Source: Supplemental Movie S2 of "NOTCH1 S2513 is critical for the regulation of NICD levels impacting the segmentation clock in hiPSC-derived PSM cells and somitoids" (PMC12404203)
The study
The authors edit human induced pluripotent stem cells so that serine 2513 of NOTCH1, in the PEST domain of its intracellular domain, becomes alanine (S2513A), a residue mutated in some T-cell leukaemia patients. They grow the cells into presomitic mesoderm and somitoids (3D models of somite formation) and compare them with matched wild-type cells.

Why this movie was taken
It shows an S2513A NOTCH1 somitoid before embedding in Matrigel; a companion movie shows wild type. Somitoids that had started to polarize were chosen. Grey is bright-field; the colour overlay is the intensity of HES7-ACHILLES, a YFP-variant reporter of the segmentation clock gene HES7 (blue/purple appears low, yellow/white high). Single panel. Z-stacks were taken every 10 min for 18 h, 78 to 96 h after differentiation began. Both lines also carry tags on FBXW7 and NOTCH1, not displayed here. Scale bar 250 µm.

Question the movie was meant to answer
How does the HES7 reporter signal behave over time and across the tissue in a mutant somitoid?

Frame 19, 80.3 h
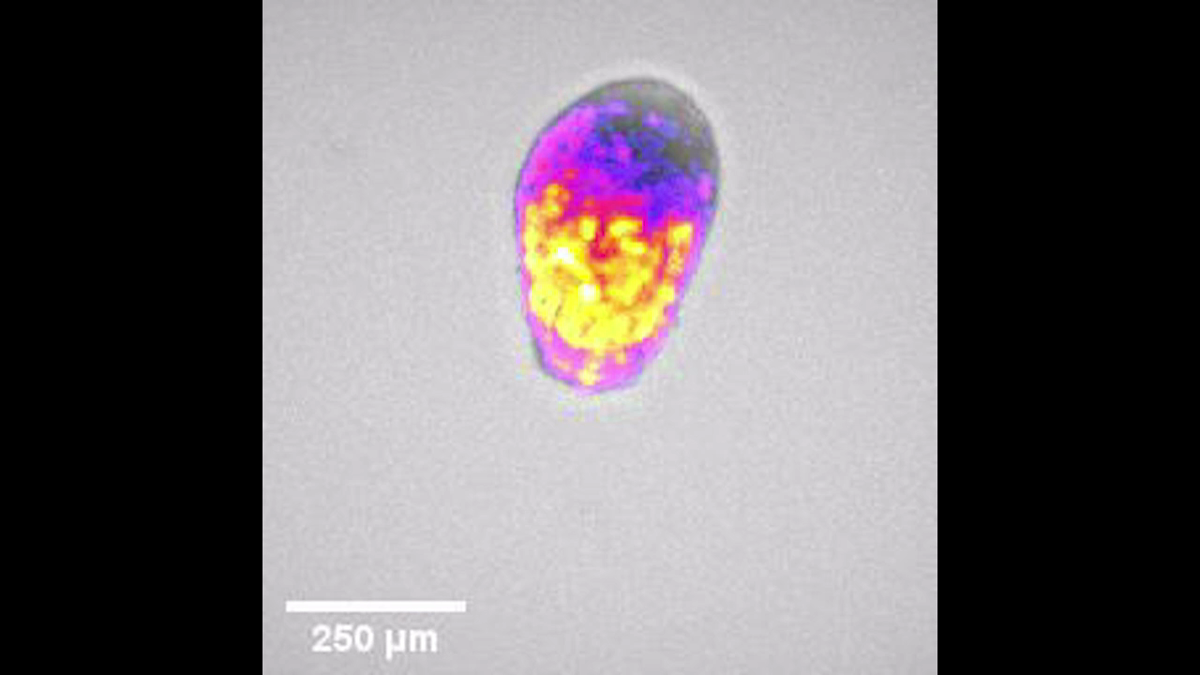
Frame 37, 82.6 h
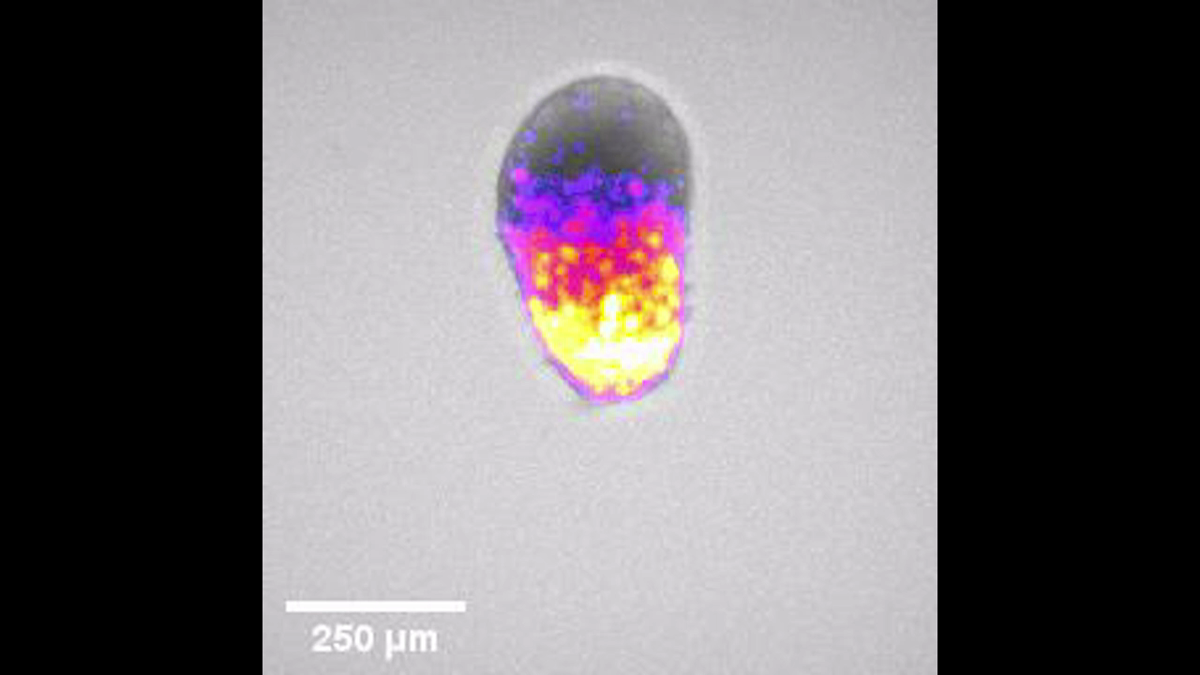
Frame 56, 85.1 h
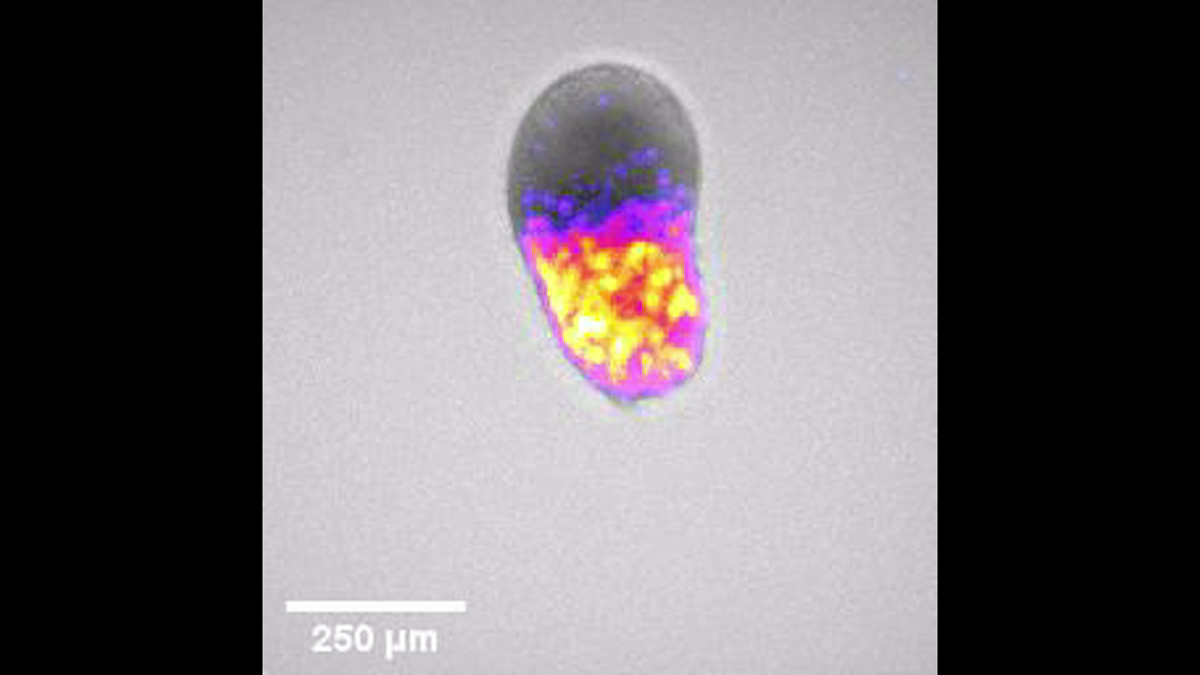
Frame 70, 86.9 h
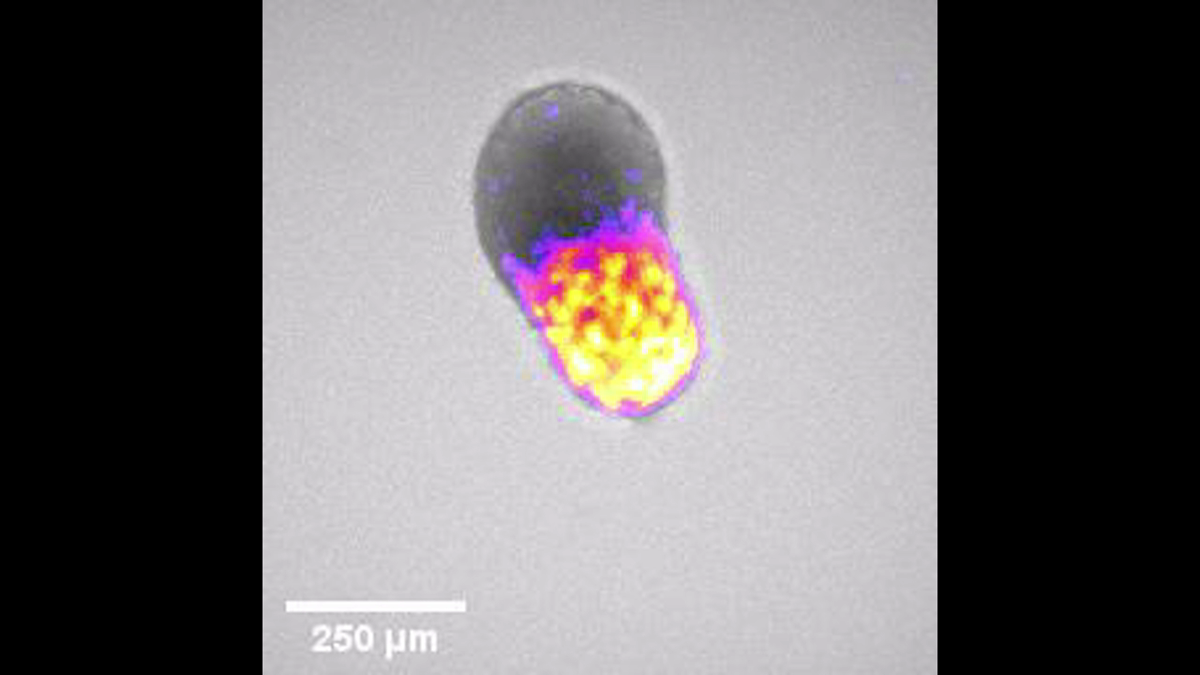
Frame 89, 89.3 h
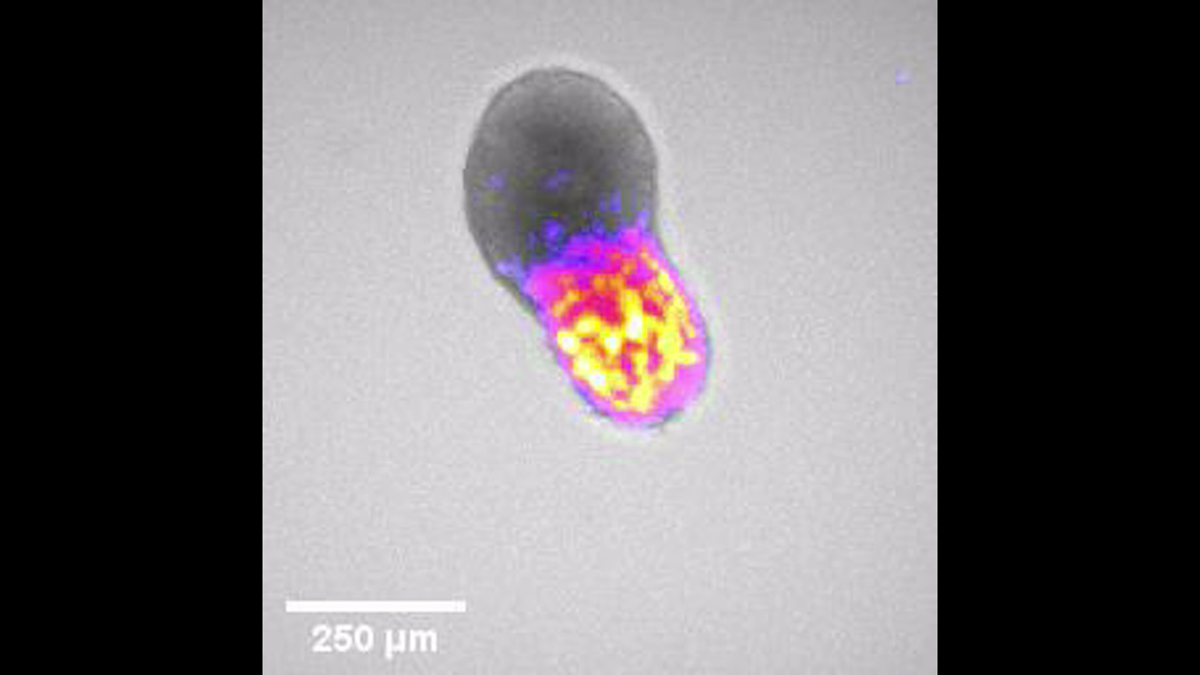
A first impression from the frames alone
The tip completes four HES7 pulses while the middle completes three, so the middle has either accumulated almost a full cycle of lag or skipped a pulse. Seen: tip maxima fall near 79, 82.2, 87.6 and 92.8 h, and mid-tissue maxima near 80, 86 and 92 h. By 92 h tip and middle are high together. The notes read this as a lag growing from 1 to over 4 h. The same peaks also fit a middle that is back in step with the tip after missing one pulse. Established: presomitic cells normally cycle more slowly as they mature, so some growth of lag is expected. Inference: a 4:3 count would mean a phase slip, which coupled oscillators show when their frequencies differ too much for the coupling. That differs from a smooth phase gradient and could be a more specific consequence of altered NOTCH turnover than a slower clock alone.

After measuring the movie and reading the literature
Mutant somitoid's middle lags its tip
In one NOTCH1-mutant human somitoid, the clock reporter at a fixed distance of about 0.2 mm from the tip went through about 0.4 fewer cycles than the tip in 13 hours; neither a skipped pulse nor an effect of the mutation could be shown.

The segmentation clock normally sweeps from the tail tip forward, because presomitic cells cycle more slowly as they mature. The question was whether, in this S2513A somitoid, the middle skipped a pulse. The test that could decide, single-cell phase through the zone between tip and middle, cannot be run on this movie. The tests that could be run do not establish a slip.

Only 98 of 142 frames are unique; at 10 min each the film lasts 16.2 h, so the given hours are stretched by about a tenth. The tip peaks at about 82, 86.4 and 91 h and is already falling from an earlier pulse at frame 1. The middle (180-220 um from the tip) peaks at about 79.6, 84.8 and 89.5-90.5 h. The reader saw real peaks, but 4:3 depends on a pulse cut by the start of the film.

Over 13.3 h the tip region passes 2.96 cycles and the middle 2.56. A deficit appears in 15 of 15 tip-fixed analyses, all of the same somitoid. Measured from the front of the signal instead, it vanishes (2.97 vs 2.96), so a moving border may explain some or all of it. The single matched wild-type somitoid keeps step when pooled (3.16 vs 3.09), but its strips and halves scatter from -0.77 to +0.80 cycle, so I do not claim a difference between genotypes.

A phase singularity appears in 13 of 15 mutant tip-fixed analyses, pooled at about 86 h and 160 um. It also appears in 9 of 15 wild-type analyses, though elsewhere along the axis. In the mutant it lies where the oscillation almost disappears, falls at different times on the two sides, and is absent from the outer right strip, where the lag grows smoothly. Simulated tissue with a steep smooth lag and no slip gave the same sign in 66-98% of runs at 30 um blur, rarely or never with less blur or shallower steps. The real blur is unknown. The body also swings some 45 degrees at 89-90.3 h, across the last mid pulse.

The paper reports disturbed direction and an unchanged pre-embedding period, taken from one region. Its still figures appear to show a different mutant somitoid. Posterior-led HES7 waves are known in somitoids.

My view: slower cycling of the middle in this one somitoid, 55%; geometry, 30%; a true slip, 10%. Cause and mechanism are untested. Unsaturated stacks with cell tracks in several somitoids of each genotype would decide.

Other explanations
1. True phase slip, about 10%. For: singularity in 13 of 15 mutant tip-fixed analyses. Against: 9 of 15 WT analyses also give one; amplitude there is near zero; the time differs by side (83.4 h left, about 89 h or none right); none in the outermost right strip. Simulated smooth lag with no slip gave an apparent dislocation in 66% (lag 0.65) and 98% (lag 0.75) of 50 runs with a steep step (8 um) and 30 um blur, in 14% with lag 0.75 and 15 um blur, in 12% with a 15 um step and 30 um blur, and in none of the other completed settings (lags 0.5-0.75). So a dislocation would be unexpected if real blur is small; the blur is not known. Required test: single-cell phase through 130-190 um; cannot be run.

2. Geometry, about 30%: moving signal border, bending or projection change which cells lie at 180-240 um. For: deficit gone in front-fixed coordinates; swing at 89-90.3 h; third mid maximum 89.3 h on the right but up to 90.8 h on the left. Against: lag growth precedes the swing. Required test: cell-frame measurement; block matching failed.

3. Saturation: unlikely as the cause, since raw green and colour-map inversion agree, but tip peaks are clipped.

4. Hidden mid peak at 80-86 h: none in the pooled trace besides 84.8 h; some single strips show extra weak maxima.

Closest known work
Nearest: PMC12404203 (source, passages opened): same line and assay, reports lost P-to-A directionality. Left as new: only a position-dependent cycle count in one somitoid.
PMC9050736 (human somitoids, passages opened): HES7 waves travel posterior to anterior, posterior leading, with kymograph and posterior/anterior phase traces. Differs: normal cells; no cycle deficit in the passages read.
PMC11643631 (zebrafish, passages opened): waves arise because cells slow as they mature and flow anteriorly. Same: anterior slowing. Differs: species, cell tracking, no NOTCH change.
PMC6607002 (passages opened): S2513 needed for the NICD-FBXW7 interaction; raised NICD linked to a longer clock period and delayed oscillation in explants. Differs: drugs, no tip-versus-middle comparison.
PMC11165719 (abstract opening only, in search): model of self-organised phase waves; a lead.

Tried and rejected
Wave connection by eye: depends on lateral strip. Axial velocity by block matching: quantised to 17 um/h steps and mostly zero, so no cell-frame analysis. Phase singularity as evidence of a slip: rejected, since WT gives them in 9 of 15 analyses. Embedded movies: first run returned nothing, redone; different stage and geometry. A check geodesic phase spoiled by missing values, redone in a check. Synthetic result for lag 0.85 was cut off and is not used. Single-nucleus tracking was not attempted on the compressed, projected movie.

